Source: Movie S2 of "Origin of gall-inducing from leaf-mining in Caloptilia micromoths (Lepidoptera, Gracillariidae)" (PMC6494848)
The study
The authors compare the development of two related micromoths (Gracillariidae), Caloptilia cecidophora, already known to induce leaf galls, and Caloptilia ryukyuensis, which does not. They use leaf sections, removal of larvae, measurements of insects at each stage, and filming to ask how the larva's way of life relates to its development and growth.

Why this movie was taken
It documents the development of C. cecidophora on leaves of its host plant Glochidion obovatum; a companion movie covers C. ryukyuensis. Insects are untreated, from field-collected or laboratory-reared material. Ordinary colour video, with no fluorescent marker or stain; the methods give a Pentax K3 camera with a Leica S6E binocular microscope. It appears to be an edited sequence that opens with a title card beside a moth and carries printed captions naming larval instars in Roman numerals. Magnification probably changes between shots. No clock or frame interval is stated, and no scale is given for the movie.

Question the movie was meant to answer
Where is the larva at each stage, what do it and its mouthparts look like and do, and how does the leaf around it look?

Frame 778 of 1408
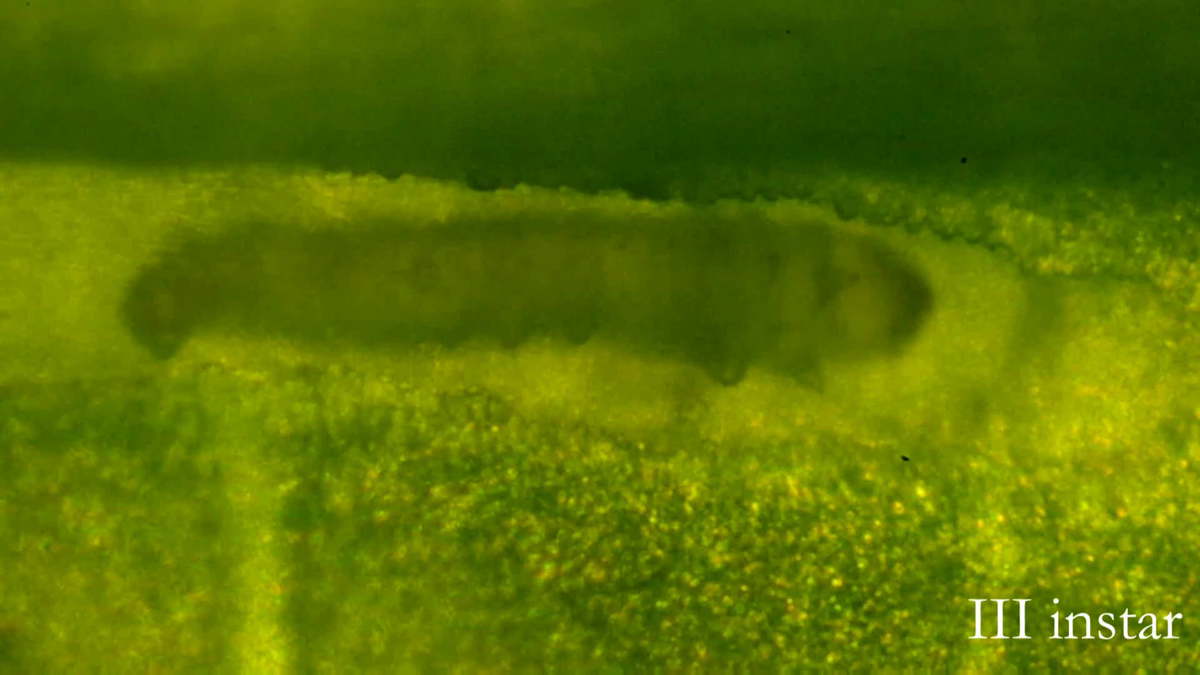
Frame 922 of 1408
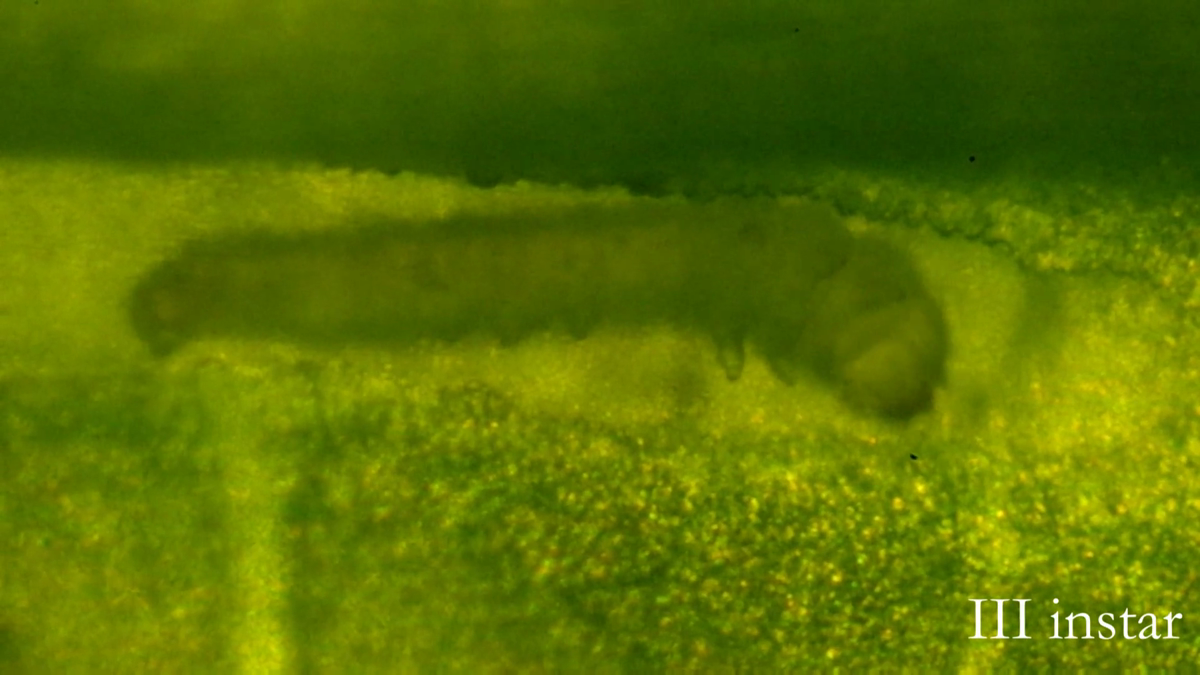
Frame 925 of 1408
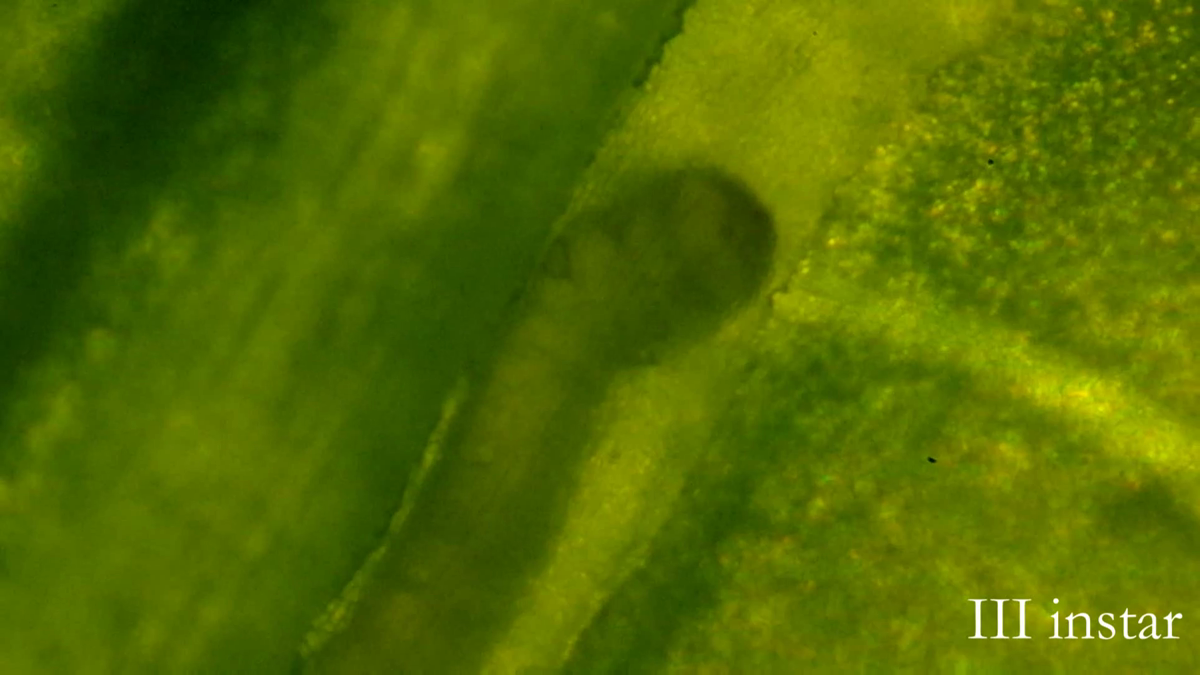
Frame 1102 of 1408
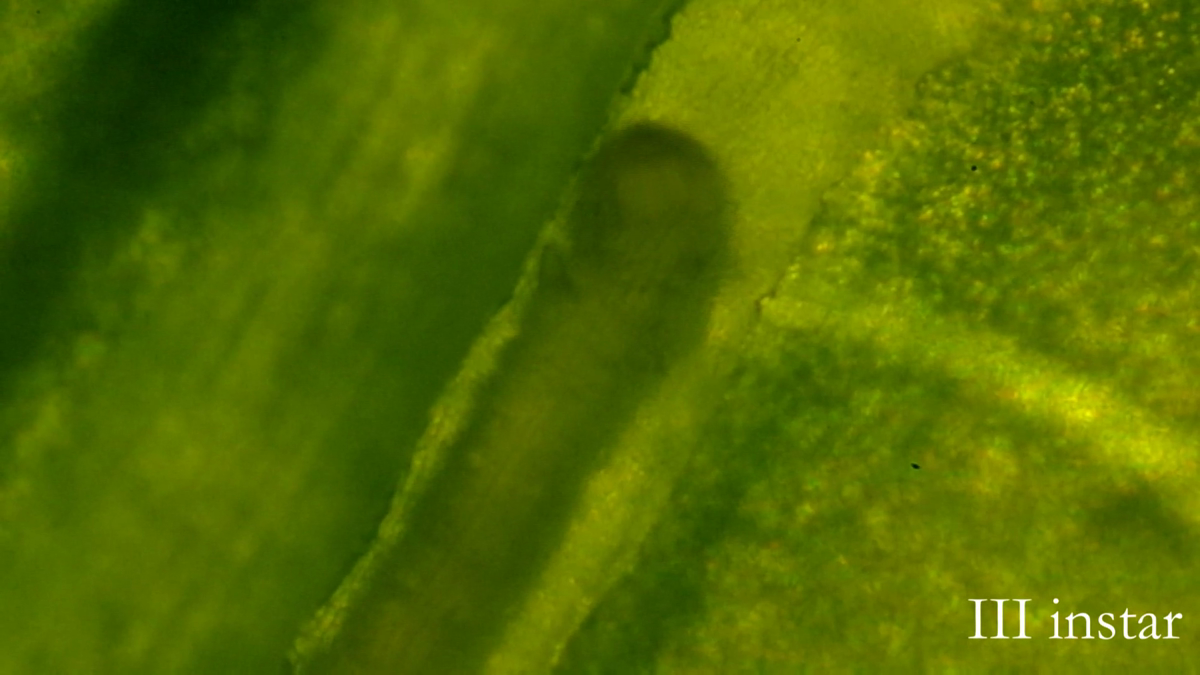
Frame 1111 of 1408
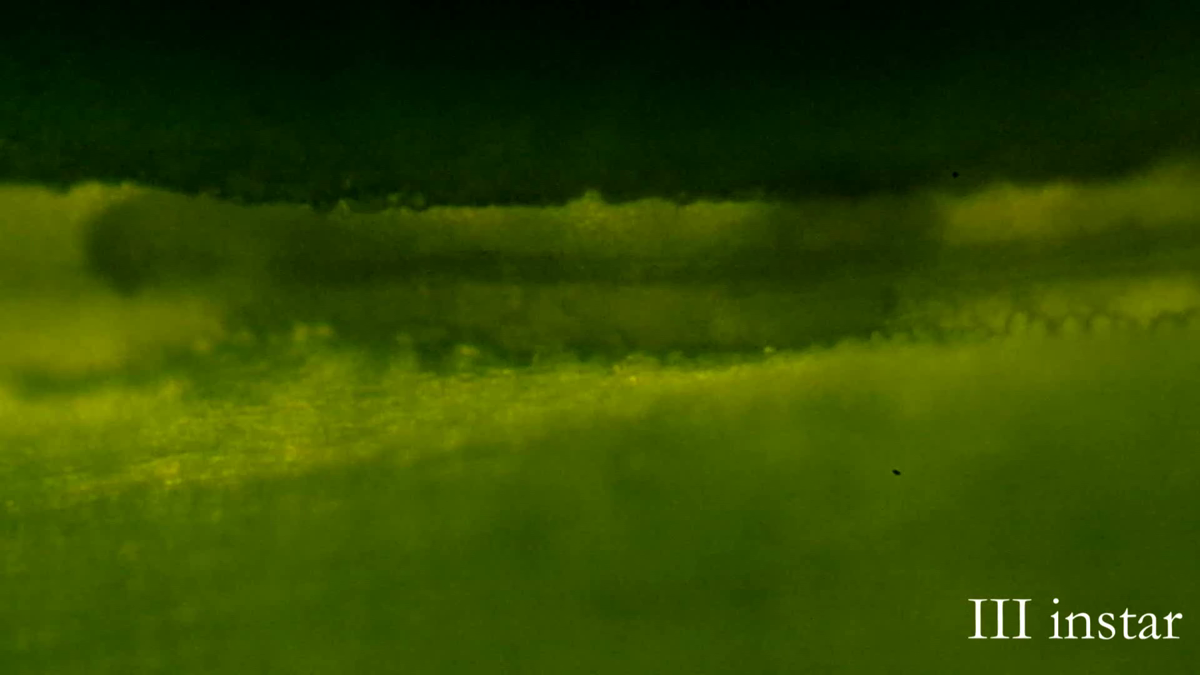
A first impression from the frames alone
The larva repeatedly dabs one wall spot without removing tissue. Seen: the dark head tip returns to almost the same margin point (contact or near-contact at 965, 1006 and 1046), five times by the notes' count. It draws back between visits while the margin and its notch keep their outline. Inference: the two usual readings each fit imperfectly. A grazer should erode the wall or move its bite. A larva spanning the mine with silk should also touch the opposite wall, but in this bout the withdrawals are not followed by contact there. Pricking the wall, depositing silk or secretion into it, or tasting it would all fit a repeated one-site contact with no tissue loss. If something is delivered to living cells, this could be part of gall induction, in the instar when it is reported to begin (PMC12895181). No puncture, thread or droplet is resolved.

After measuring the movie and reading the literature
Larva nods at one mine-wall spot, probably spinning
In one shot of one young gall-moth larva, four of six head swings go to nearly the same place at the mine edge with no visible tissue loss, most likely while spinning the silk the authors say pulls the mine edges together; delivery of a gall-inducing substance is neither shown nor excluded.

What cannot be tested comes first. The movie cannot show whether the mouthparts touch the wall, whether anything is delivered, or what that spot later becomes. There is no matched view in the companion movie. Everything below rests on one shot of one larva.

Seen: after removal of drift the third-instar head makes six approaches to the green mine edge. Four of the six, at frames 964, 982, 1012 and 1042, return to within about 10 pixels of one position; the first lies lower and the last higher and farther off. The visited margin is as unchanged as unvisited tissue, while an artificial 5 pixel bite is detected and a 3 pixel bite is at the limit. 'Contact' fails as a measured statement: the head front ends some 10-18 pixels short of my hand-traced margin, at a different focus.

Between the four visits the head goes only to mid-mine, as the first reader said. After them it swings towards the vein side twice, without resolved contact. A second third-instar shot does not repeat the one-site pattern: there the head alternates between vein side and lamina side, four turns each, also without clear margin loss. Its turning points wander by tens of pixels, so it may be a different act; one visited vein patch changed somewhat more in grey level than its neighbours.

Inferred: spinning is the most likely purpose, about 55%. The authors cite this movie for third instars drawing the mine edges together with silk, and the spinneret is present by this instar. Lines along the mine axis stay fixed to the leaf above the moving head, and similar lines are drawn in Fig. S1; they may be creases in the cover or ordinary texture. Against this, no thread or silk build-up is visible, and the four central visits do not alternate with the far wall.

Small-bite feeding is the main rival, about 27%: the mandibles chew, paired points protrude at the visits, and loss of single cells would escape the test. Probing takes about 12%.

Gall induction by something delivered here is about 6%. The instar and the place of cell division fit, and the authors already suggest a third-instar secretion, but nothing in these pixels points to it.

The nearest known paper is the source itself (PMC6494848). What is left as new is a small detail: four of six swings in one shot return to one site without visible loss. I did not find it in the text, figures or supplement parts read, nor in the passages of the other four papers opened.

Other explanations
1. Small-bite feeding or scraping at one place, about 27%. For: chewing mandibles, paired points protruding at visits, and the paper's 'feeding sites'. Against: no loss at or above a 5 px disc, but smaller or deeper bites are untested.
2. Probing, tasting, or restlessness under the lamp, about 12%. For: contact unresolved, site shifts in first and last approaches. Against: 4 of 6 returns within about 10 px.
3. Delivery of secretion to living cells as the main purpose, about 6%. For: right instar; edge-cell divisions (Fig. 1) are absent after killing the larva before it (Fig. 2). Against: contact unresolved; no droplet, puncture or cell response. It could also accompany silk or feeding.
4. Drift or editing artefact: rejected.

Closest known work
Nearest: PMC6494848 (source; opened): same movie and instar, silk drawing mine edges together, suggested third-instar secretion. What is left: the detail that 4 of 6 swings in one shot return to one site without visible loss. PMC12895181 (opened): gall-inducing relatives; cites induction in the third instar and reports silk sealing of frass holes; no head behaviour in passages read. PMC6303051 (opened): gracillariid inducing and eating callus in its mine; no nodding in passages read. PMC10304984 (opened): review naming feeding wounds, saliva and possibly frass as gall stimuli; no behaviour. PMC4206229 (opened): pyralid shelter builders with stereotyped silking; no mine.

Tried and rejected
Five identical visits: rejected, 4 of 6. Mask minimum distance as proof of contact: rejected, flank pixels and a hand-traced margin; row profiles show a gap (its -14 px entries at y = 240 also occur with the head elsewhere, so are margin noise). One-site repetition in shot 778-922: not found, turns alternate; the earlier cap track in a check was partly contaminated by the dark vein, and vein-side y values near 250 in a check sit near the vein too. Silk build-up in the strip: none seen. S3 as control: no matched view. Micrometre conversion: not relied on; no movie scale, and the Fig. S4 bar and Fig. 4 head width disagree for this instar. Tests that cannot be run here: contact depth, thread or secretion staining, spinneret ablation, later histology of the visited spot.

